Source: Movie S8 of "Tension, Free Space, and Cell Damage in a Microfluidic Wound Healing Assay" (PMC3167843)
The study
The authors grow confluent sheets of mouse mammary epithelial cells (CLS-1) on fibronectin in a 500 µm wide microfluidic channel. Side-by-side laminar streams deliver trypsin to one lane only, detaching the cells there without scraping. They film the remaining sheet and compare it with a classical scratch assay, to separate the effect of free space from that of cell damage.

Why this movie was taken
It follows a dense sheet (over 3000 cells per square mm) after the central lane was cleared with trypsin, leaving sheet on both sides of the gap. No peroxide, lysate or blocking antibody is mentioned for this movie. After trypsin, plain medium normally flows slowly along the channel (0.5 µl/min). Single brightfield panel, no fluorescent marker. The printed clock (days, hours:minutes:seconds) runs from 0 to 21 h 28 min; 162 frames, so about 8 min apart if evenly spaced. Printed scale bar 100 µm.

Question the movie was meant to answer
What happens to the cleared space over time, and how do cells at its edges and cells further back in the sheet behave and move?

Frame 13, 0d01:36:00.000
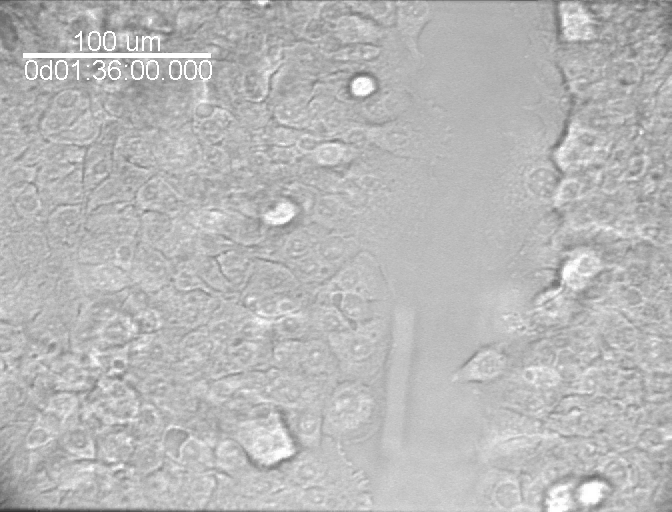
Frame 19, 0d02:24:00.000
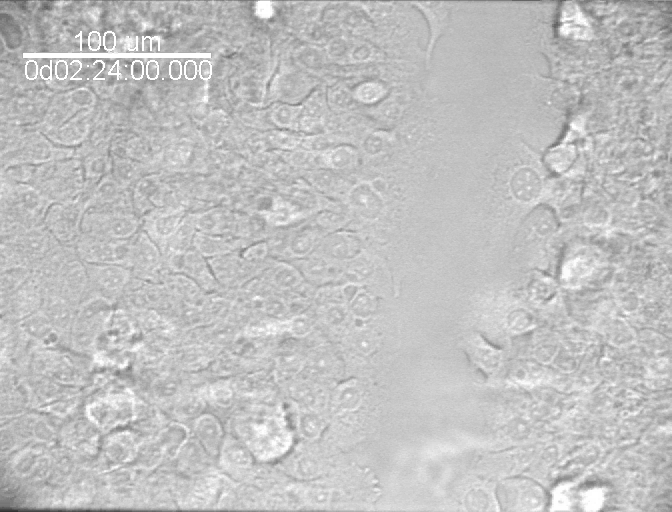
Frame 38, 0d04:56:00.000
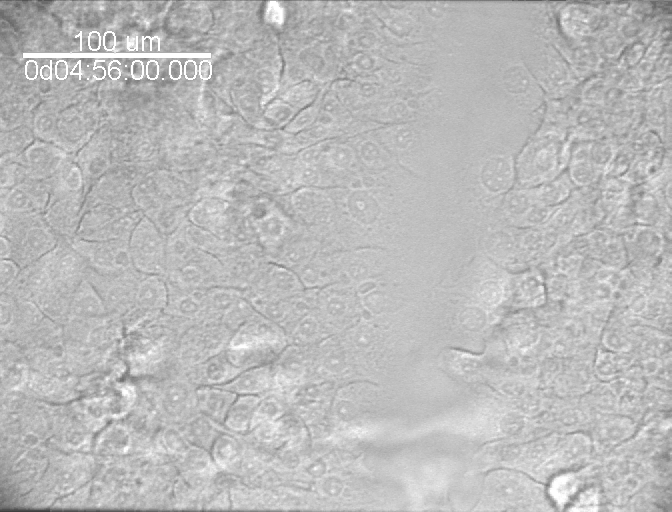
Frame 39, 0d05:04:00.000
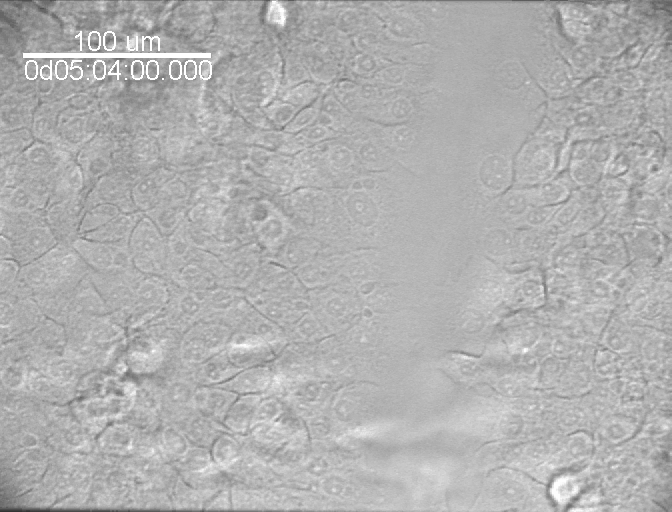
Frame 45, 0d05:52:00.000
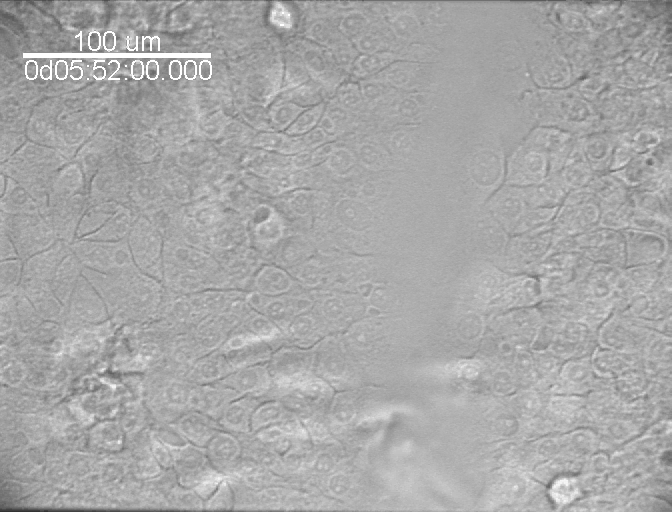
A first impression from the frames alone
A left-front cell seems to keep a pair of large vacuoles for about 20 h, and so shows whole-cell transport on the side described as nearly stationary. Seen: small ring-like bodies lie in a left border cell from about 1.5–2.5 h, are a clear pair by about 4–5 h, and recur near the same place in almost every sampled frame up to the vacuolated cell of 16–21 h. Before they appear, a crescent and then narrow loops mark the place where rounded border cells re-spread against each other. If this is one cell, it moved roughly 20–25 µm toward the gap between about 3 and 15 h (estimated by eye), more than the small left-sheet gains in the notes suggest. Inference: the vacuoles may be trapped clefts between re-spreading cells, fused macropinosomes or remnants of a partly engulfed neighbour. Vacuoles this long-lived in a motile cell are unexpected, and they make a natural tracer.

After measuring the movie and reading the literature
A wound-edge cell keeps vacuoles for 19 hours
In one cell at the wound edge, a dark crescent seen as the cell flattened resolved into two bubble-like bodies, the larger of which can be followed for about 19 hours, but long-lived bubbles are common in this cell line and these mostly shifted place inside the cell rather than showing how far it travelled.

The first reader saw something real, in one cell. A trypsin-rounded border cell at mid-height on the left front flattens during the first 90 minutes. A dark crescent opens along its rear, swells at both ends, and by 2.1-2.4 h there are two dark, bright-rimmed bodies flanking a nucleus. Movie S9, the same field at 2-minute steps, shows the crescent opening and its upper end swelling.

The larger body can be followed almost without help. Forward linking from 2.4 h and backward linking from the last frame meet within 4 px across a 4-frame interruption. It very probably lasts about 19 h, shrinking from about 5.9 to 4.4 um. The smaller body is secure only to frame 92; it then reaches a boundary junction, and what is probably the same body joins its partner by frame 104. The backward test of that identity failed.

The whole-cell-transport reading came out against. The large ring advances about 22 um between 3 and 16 h, but passes from 5-9 um behind the adjacent nucleus to 7-10 um ahead, while that nucleus advances about 9 um and later falls back (nuclei by eye, host uncertain in frames 74-107). It is a poor tracer of cell travel.

Nor is longevity exceptional. In Movie S4 a dye-excluding hole beside a nucleus persists all 22 h, and another nucleus carries a pair. Similar holes occur in scratch movie S5, and Movie S2 shows large vacuoles at 0 s. In the movies checked, long-lived vacuoles look like an ordinary trait of this line.

What remains unusual is the birth, and it is rare: 1 of 10 edge groups. A second flattening cell showed a dark vacuole already inside the rounded body, without a crescent, which favours pre-existing vacuoles and lowers confidence in a trapped-cleft origin. A pocket between two cells cannot be excluded for the first 8 h, because boundary lines end on the rings. Cause, contents and membrane are untested: there is no dextran, membrane dye or z-stack.

The paper does not mention vacuoles in the passages searched. Fig S5, which shows this field, plots gap area and displacement only. Nearest precedents are detachment-induced giant vacuoles in mammary cells, which break up and vanish on re-adhesion, and vacuolar apical compartments, which disappear when junctions return. New here is one cell's crescent-to-pair sequence, with long retention of at least the larger body.

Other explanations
1. Pre-existing vacuole revealed by flattening (about 25%). For: S2 shows large vacuoles at 0 s; S4 at frame 1; the second cell at (280,215). Against: in the target cell the bodies emerge at the crescent's two ends.
2. Intercellular pocket or small lumen (about 20% for the whole record, higher for the first 8 h). For: boundary lines end on the rings in frames 49-63. Against: enclosed in one outline late.
3. Cell-in-cell or partly engulfed neighbour (under 5%). For: a boxed nucleus beside a crescent in frames 13-18. Against: no inner body persists; PMC5505699 found detached interphase cells barely penetrate adherent hosts.
4. Stored apical vacuole (VAC) after junction loss: overlaps with the leading view and needs markers. Against a classical VAC: reported VACs disappear once junctions re-form.
5. Turnover of different vacuoles: for the large ring possible only within a 4-frame gap; for the small ring not excluded in frames 93-99.
6. Optical or focus artefact: unlikely, given contrast above random controls and dye-excluding holes in S4.

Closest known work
Nearest: PMC11542918 (passages read). MCF-10A mammary cells in suspension occasionally form a giant unilocular vacuole, mostly after actin disruption, by macropinocytosis-like invagination and fusion; on re-attachment it breaks into smaller vacuoles that are eliminated. Same: mammary cells, detachment and re-attachment, a large space breaking into smaller ones. Differs: hours in suspension, LatB for high yield, nearly fills the cell, lost on re-adhesion; here minutes of partial detachment and about 19 h retention.
PMC13547361 (passages read): MDCK and Caco-2 cells internalise apical membrane into vacuolar compartments when junctions are lost; these disappear when junctions re-form. Differs in fate and apparent origin.
PMC5505699 (passages read): entosis in adherent epithelium; argues against engulfment.
Left as new: one edge cell in which a crescent resolves into two bodies, at least one kept through closure. No paper describing that was found in searches 25-28 and 31-34 (titles/abstracts, open access only).

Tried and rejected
Backward linking of the small ring jumped onto the large ring: a failed test of its whole-movie identity. Whole-field registration as a drift reference was rejected: the two sheets move differently and no substrate mark exists. Automatic counts of long-lived dark spots in S4/S5/S10 (reversible full-length tracks 9/5/1 at the small scale and 16/3/2 at the large, for strong spots) are approximate because cell-cell gaps are also dark; only holes checked by eye were relied on. The survey of 10 edge groups for repeat births found no second crescent-to-pair. The second vacuole, near (262,205) drifting to (245,230), is blurred in frames 63-88 and was not linked automatically.

